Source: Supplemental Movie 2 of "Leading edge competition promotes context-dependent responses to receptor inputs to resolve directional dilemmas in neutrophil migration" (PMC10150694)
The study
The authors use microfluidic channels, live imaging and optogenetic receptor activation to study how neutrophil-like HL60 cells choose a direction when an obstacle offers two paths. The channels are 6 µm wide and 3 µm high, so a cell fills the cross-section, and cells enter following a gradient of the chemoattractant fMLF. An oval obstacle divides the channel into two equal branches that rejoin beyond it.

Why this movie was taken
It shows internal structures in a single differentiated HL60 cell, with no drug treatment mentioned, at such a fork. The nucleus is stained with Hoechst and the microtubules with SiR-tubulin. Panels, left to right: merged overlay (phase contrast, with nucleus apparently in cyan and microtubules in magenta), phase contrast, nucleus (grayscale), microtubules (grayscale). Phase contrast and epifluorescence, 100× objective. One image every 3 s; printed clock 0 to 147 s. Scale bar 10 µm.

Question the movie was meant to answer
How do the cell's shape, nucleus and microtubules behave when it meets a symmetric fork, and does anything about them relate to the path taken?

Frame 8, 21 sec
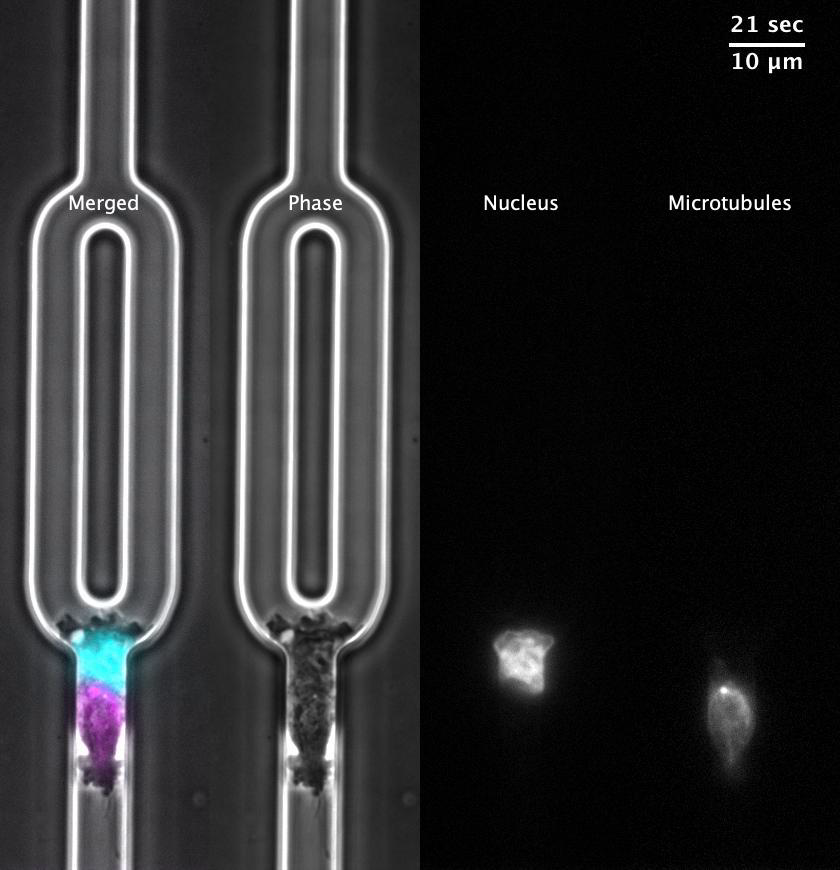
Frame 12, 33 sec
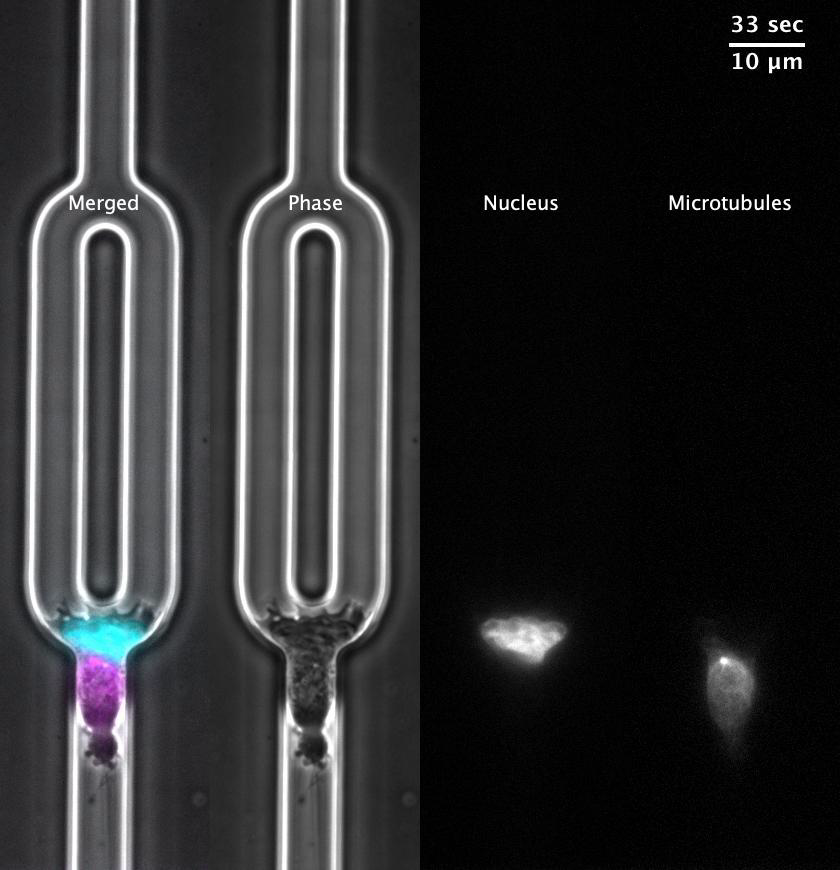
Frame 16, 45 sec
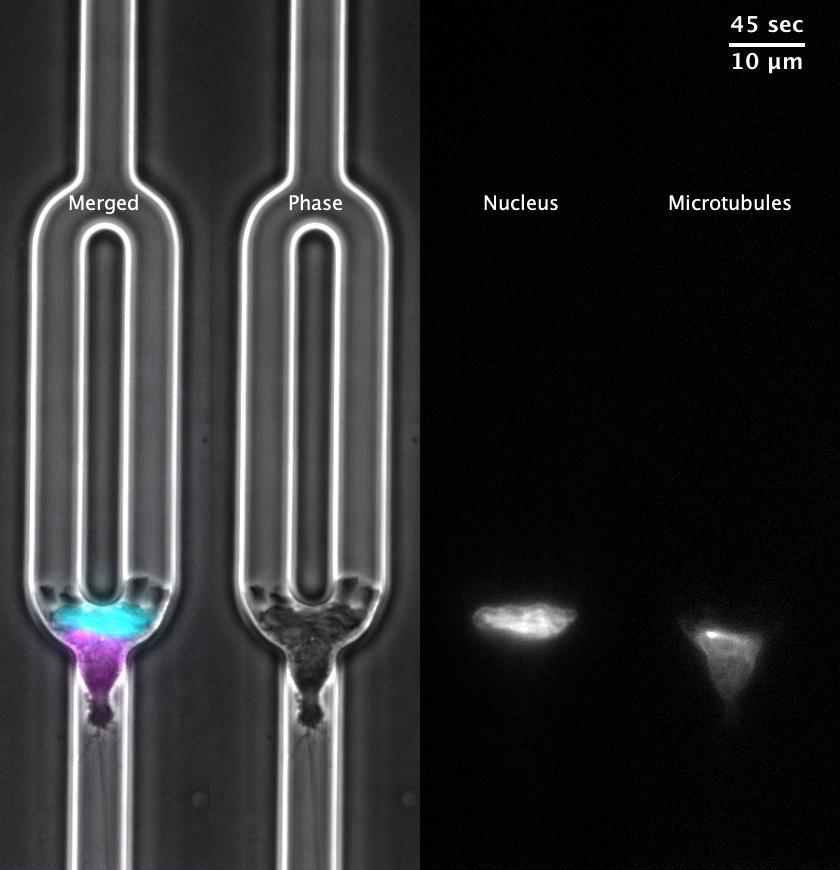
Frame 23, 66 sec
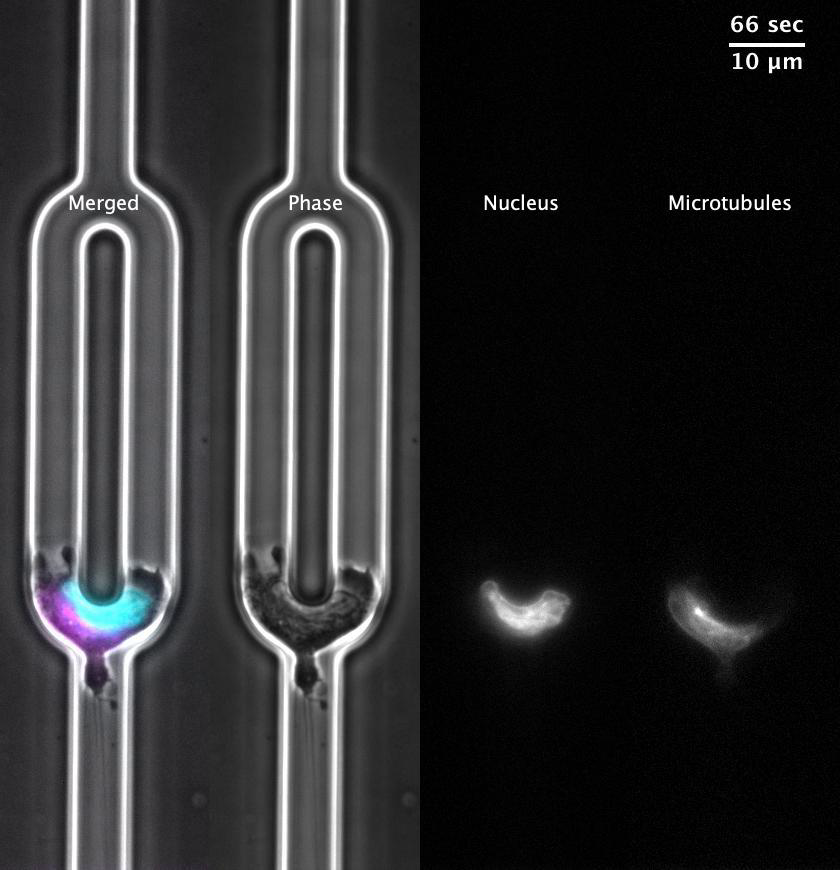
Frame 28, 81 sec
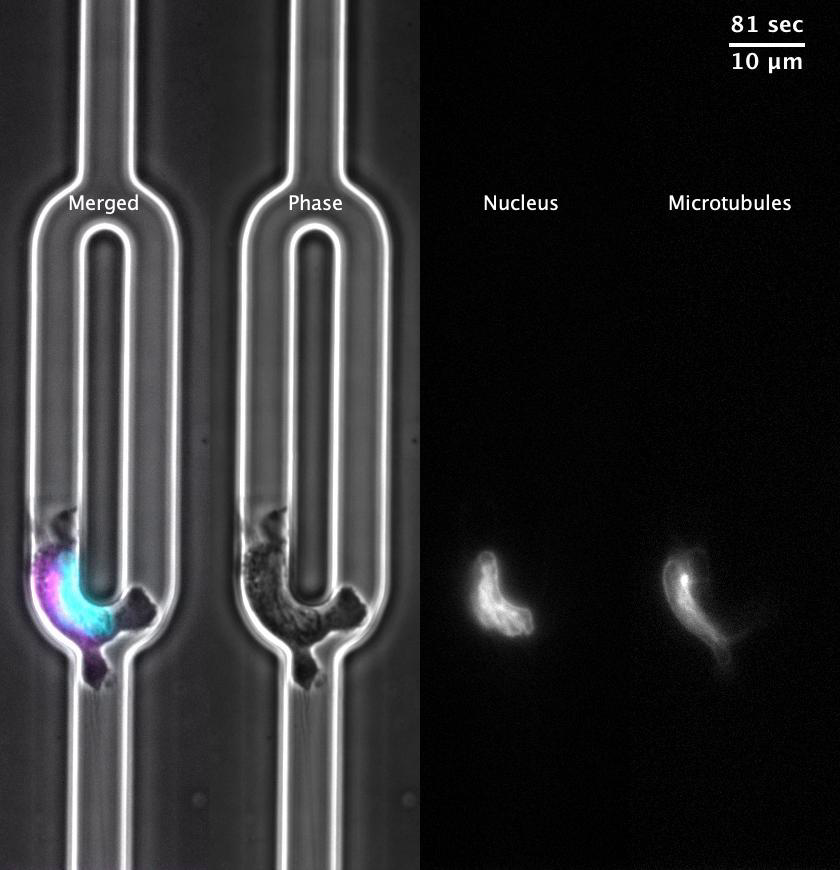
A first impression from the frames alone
The early leader stalls before being overtaken, so the choice is reversible after both arms are committed. The right front is slightly ahead at about 45 s, stops by 54-60 s and turns concave, and the left front then takes the lead. The right side begins to peel from its wall only at 63-66 s. Stalling therefore precedes visible detachment and retraction. A lead in length alone did not win, which suggests competition through tension, shared polarity components or local front persistence. Since the right stopped before the left was ahead, a simple rule that the longer arm suppresses the shorter does not fit this cell.

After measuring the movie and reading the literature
Early front-runner arm stalls, then loses
In this one neutrophil-like cell, the arm that was about one micrometre ahead stopped first and was overtaken a few seconds later; across the six cells checked the early leader lost in four and won in two, so a small early lead did not reliably decide the path.

The question is whether the arm that was ahead in this forked cell stalled before it was overtaken, and whether that says something new about how the cell chooses.

What cannot be tested comes first. No force, Rac, Cdc42 or myosin is measured in this cell, 3 s sampling cannot separate the stall from the rival's speed-up, and six example movies give no rate. Cause is therefore untested.

The event is real in this one cell. After aligning frames and subtracting the empty channel, the right front leads from 42 to 54 s at every threshold, by about 1 um at its peak, or up to 1.8 um for the dark tip. Arm area agrees. The right front slows in 48-51 s and has stopped by 54 s while slightly ahead; the left passes it at about 55-60 s. The margin is one or two frames. The left front is pale and the right dark: mixing edge definitions would erase the lead, but any single definition keeps it. The claim about later peeling needs correcting: wall crescents begin to rise around the stall, and on both sides.

Across cells the leader lost in 4 of 6: S2, S3 (nocodazole), S5 (early-stimulated) and S9 before stimulation. It won in 2: S1, with a lead near edge error, and S8. In untreated, unstimulated cells it lost in 2 of 4. Stall came first in only 2 of the 4 losing leaders, S2 and S5; in S3 they coincide, with the winner speeding up earlier, and in S9 overtaking came first. In S5 both fronts paused together before the leader retracted. So "a small lead does not decide" survives; "stalling precedes overtaking" is not general.

The best reading is that two nearly equal fronts differ by chance until one weakens late. The source paper says this for populations: speeds match in the first half, diverge near 60%, and the loser stalls near 90% before retracting (Fig. 4B); shape does not predict direction until late (Fig. 2). This cell is Fig. 1D, with retraction marked at 66 s; the lead change is visible there but not remarked on. Seesaw competition between arms is described for other cell types (PMC12757058). What is left as new is the measured reversal in one cell and the tally.

The phrase that both arms were committed and the choice then reversed overreads the data: in the paper's terms this is before the choice. Tension, shared components and local persistence are not separated. The centrosome spot moved left before the stall, an unreplicated correlate.

Follow-up: count lead changes and stall order in the authors' 100-cell datasets.

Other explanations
1) Edge-detection artefact, a pale left front against a dark right front: about 12%. For: the lead disappears if different edge definitions are mixed. Against: same sign from 42 to 54 s at thresholds 4-20, for bright and dark edges and for area.
2) The longer arm suppresses the shorter by length alone: under 10% as a strict rule. Against: S2, S3, S5 and S9 (4 of 6). For: S1 and S8 (2 of 6). A rule based on actin or Cdc42 rather than length is untested.
3) The winner speeds up and so stops the leader: about 30% as a contributor. For: left speed rises 11 to 16 um/min at 51-54 s, overlapping the final slowing; in S3 the right front speeds up from about 60-69 s while the left slows, before the left stops. Against: in S2 right slowing is seen first (48-51 s), by only one frame, so order is unresolved. In S5 both fronts pause together at 90-96 s and the right resumes as the left retracts, which fits a shared limit such as tension better than either front acting first; inferred.
4) Local failure of the right front, for example outer-wall detachment at 51-54 s: about 25% as a contributor; seen by eye only, not measured.
5) Bias from centrosome position: about 10%. The MTOC spot is left of the midline from the start and moves further left from 36-45 s (x 721 to 711), before the stall, while the nuclear centroid moves slightly right (523 to 528 by 54 s). One cell, untested elsewhere; the paper finds microtubule features the least predictive, and S3 resolves under nocodazole.

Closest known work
PMC10150694 (source, opened): nearest; same cell and system; late divergence, stall then retraction, no early predictor. Differs in giving averages rather than single-cell lead reversals. PMC12757058 (passages opened): macrophages and endothelial cells on networks; model and data show seesaw oscillations in protrusive activity between competing arms, and it cites earlier work on single Y-junctions with the same behaviour; differs in cell type, in using actin-tip area, and in repeated oscillation rather than one overtaking. Left as new: only the measured lead reversal and its timing in this cell, and the small tally of six. PMC10553818 (search abstract only): local negative feedback of Rac at the HL-60 leading edge; no fork. PMC7265309 (search abstract only): microtubule-dependent retraction in dendritic cells. Neither of these two was opened.

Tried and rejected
Frame drift, repeats and camera noise as causes: rejected. First S1 tracking locked on the panel text label for the right arm and was discarded; redone at a check. The first front measure on S5, S8 and S9 used the single highest pixel; repeated with a minimum-width rule, same leader-to-winner order. Rows in a check from before the arms separate are not arm positions and were ignored. Peeling as a marker of the loser was rejected because both lower walls peel. S4, S6 and S7 were not opened (limit of five movies).

